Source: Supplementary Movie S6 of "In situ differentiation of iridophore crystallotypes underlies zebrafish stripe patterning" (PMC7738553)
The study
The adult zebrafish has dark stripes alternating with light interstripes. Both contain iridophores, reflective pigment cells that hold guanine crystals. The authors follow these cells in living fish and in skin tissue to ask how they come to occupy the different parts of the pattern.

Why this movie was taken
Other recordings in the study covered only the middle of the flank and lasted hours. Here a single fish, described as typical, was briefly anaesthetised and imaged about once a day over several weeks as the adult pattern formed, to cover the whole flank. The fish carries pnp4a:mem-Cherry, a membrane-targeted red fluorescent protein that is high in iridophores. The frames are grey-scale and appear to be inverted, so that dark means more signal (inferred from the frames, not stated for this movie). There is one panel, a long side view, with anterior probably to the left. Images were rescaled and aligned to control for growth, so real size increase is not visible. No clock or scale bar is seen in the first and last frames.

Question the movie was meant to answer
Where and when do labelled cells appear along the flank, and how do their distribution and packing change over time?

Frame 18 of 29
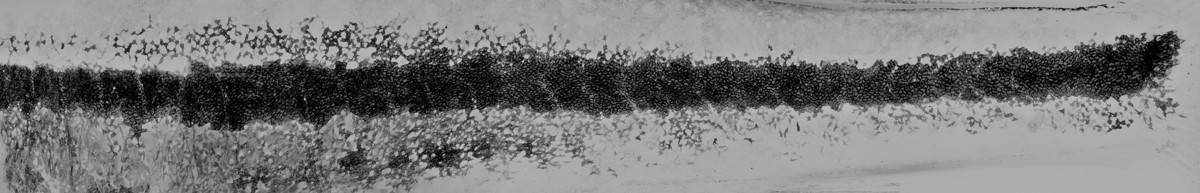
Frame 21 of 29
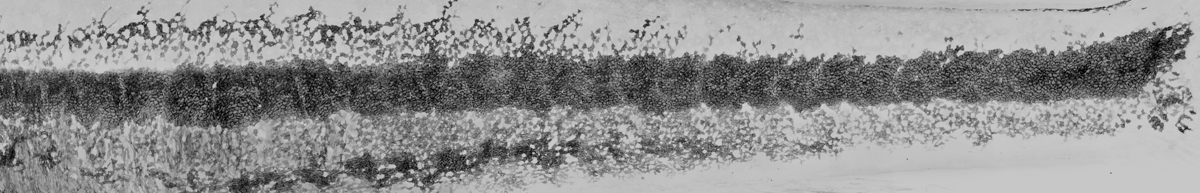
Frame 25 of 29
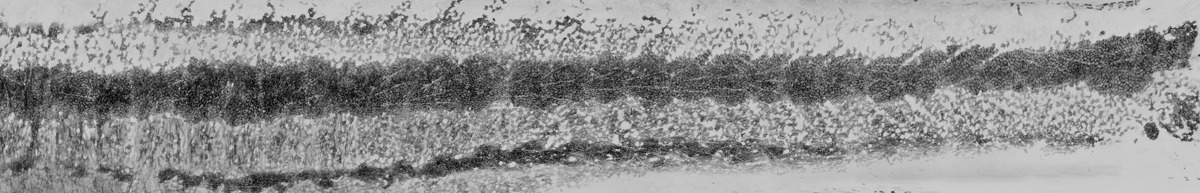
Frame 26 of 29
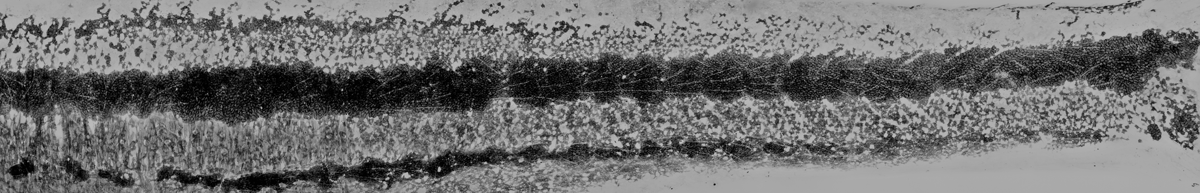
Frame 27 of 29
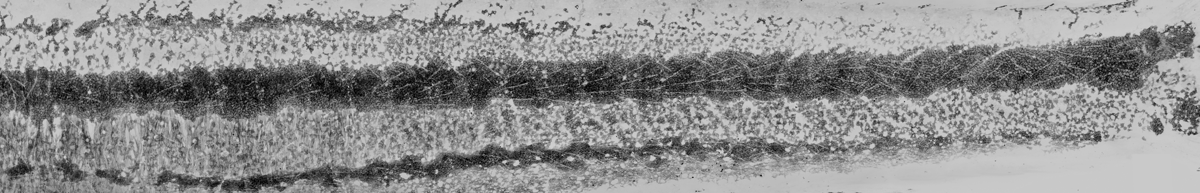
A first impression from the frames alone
The ventral interstripe starts as spaced clumps, and its front clumps flank a lasting pale column. Seen: in frames 18-21 dense patches behind the bladder lie at fairly regular intervals before joining. In the close-up of frames 23-28, two front clumps remain, and a pale dorsoventral column in the stripe above lines up roughly with the gap between them. Earlier (frames 9-14) a pale rod and a tongue of the first interstripe occupied about the same part of the segment. Inference: segmental anatomy such as ribs, myosepta, nerves or vessels may set where dense packing starts and where it is blocked, so the secondary interstripe may be built from segmental units as the midline band seems to be. Spacing was not measured against somites.

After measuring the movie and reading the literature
Second light stripe starts as segment-spaced clumps
In both of two young zebrafish examined, the lower second light stripe first appears as a row of separate clumps of reflective cells, spaced about one body segment apart, which later merge into a band; what sets the spacing was not tested.

What could not be tested comes first. No marker for muscle boundaries, ribs or nerves was imaged, and no fish had disturbed segments, so the cause of the spacing is untested. One available test also came out against a simple segmental rule: in S6 the position of clumps relative to segmental streaks drifts along the body.

Zebrafish light stripes are sheets of tightly packed iridophores. The first forms at the middle of the flank; others are added as the fish grows. The first reader noticed that the lower second stripe begins as spaced patches.

The patches are real in 2 of 2 fish examined. In S6, intervals in frames 19 and 20 average about 42 pixels with a spread under 4, and shuffled profiles almost never match this in frames 18-21; the test finds nothing before patches condense or after they fuse. Patches stay put over days. Pale streaks crossing the first stripe repeat every 40 pixels against 42-44 for patches, and behind x 300 each streak interval holds one patch, 7 of 7 or 8 of 8 depending on the frame. Weak streak peaks were removed by hand for that count.

The second fish, S7, shows short dense columns behind the bladder. Patches and streaks both repeat at 38-40 pixels; in frame 18, where no streak position was edited, 6 of 6 patches lie within 5 pixels of one horizontally. Its earlier frames show no significant periodicity. S7 is a minority phenotype.

The rest of the claim is weak. One pale column lies near the one persistent front gap in frames 23-29, but they are offset, the general correspondence is poor, and continuity with the early rod is broken. A lasting barrier is not established.

The source pictures the patches in Supplementary Fig. 4, day 18, without comment, and stresses differentiation in place. Supplementary Fig. 3 shows groups of nuclei and oblique rows ahead of the front, compatible with arrival by segmental routes, though the rows are unidentified. The published account of a patch splitting off the first stripe does not cover most S6 clumps, which arise in a separate cloud of loose cells.

The kind of event is known: iridophores appear in segmental clusters and merge to make the first light stripe (PMC4446668), and derive from segmentally repeated stem cells (PMC4853480). What remains is segment-length clumping at the start of a second stripe, in two fish. Self-organised spacing that happens to be about one segment is not excluded.

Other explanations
1. Self-organised spacing that happens to be close to a segment (about 0.3 as the cause). For: S6 phase drift, and clump period 42-44 vs 40 px. Against: same near-match in 2 of 2 fish, one clump per streak interval in S6, steady phase in S7 frame 18.
2. Optical effect of muscle, ribs or scales (about 0.05). For: the first interstripe itself shows segmental brightness bands, and many rows have segment-scale power. Against: clumps resolve into packed cells with sparse cells between.
3. Remnants splitting off the first interstripe, as the authors describe for S7 (about 0.1 as main cause). For: some S7 columns reach up toward the first interstripe. Against as a general account: most S6 clumps arise within a separate cloud of loose cells.
4. Front gap and pale column as a lasting segmental barrier (about 0.25). For: a column at frames 23-29. Against: weak correlation, offset, broken continuity; stretching over the growing belly explains it equally well.
5. Filter-made spacing: rejected by block shuffles in S6 frames 18-23; the same filter gives nothing in frames 16-17 and 24-26. In S7 lower row, frames 15-16 are null (p >0.9), 17 marginal (0.06), 18 p 0.04, 19-21 p <=0.005.

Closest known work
NEAREST: PMC4446668 (passages opened): iridophores appear in segmental clusters in early metamorphosis and merge to form the FIRST light stripe. Same: segmental clusters that merge. Differs: first stripe; new stripes are described as loose cells becoming dense and aggregating. What is left as new: segment-length clumps at the onset of the SECOND ventral stripe, measured in two fish.
PMC4853480 (passages opened): iridophores derive from stem cells at segmentally repeated dorsal root ganglia; clusters remain within 1-2 metameres. Offers a likely cause; no clumped onset of the secondary stripe seen in passages read.
PMC4058085 (passages opened): segmentally arranged post-embryonic stem cells for iridophores and melanophores.
PMC6161917 (passages opened): repeated imaging of the ventral secondary interstripe; in D. nigrofasciatus melanophores associate with vertical myosepta; no segmental iridophore clumps noted.
PMC3667786 (passages opened): bnc2+ cells, distinct from pigment cells, first lie along horizontal and vertical myosepta.
PMC7718271 (passages opened): horizontal myoseptum orients stripes.
Singh et al. 2014, cited by these for iridophore clones, was not found in the open collection and not read; it could contain this.

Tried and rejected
Deciding whether clumps lie on or between myosepta: streak tracking, rod positions and segment averaging gave steady phase in S7 but drift in S6; undecided. A general link between front gaps and pale columns: correlation too weak. S7 transient dorsal clusters, frames 9-11: intervals 32-54 px, averaging about 42, not shuffle-tested. Row-by-row scan: segment-scale power also appears in the dorsal region and first interstripe, so it is no clean negative control. S7 higher strip: frames 16-17 null (p 0.11-0.59), frames 18-22 p <=0.014. S7 streak intervals in phase analysis and S6 streak lists were hand-cleaned. p values printed as 0.0 mean below 1/2,000. Nine literature searches found no paper describing segmental onset of the secondary interstripe.

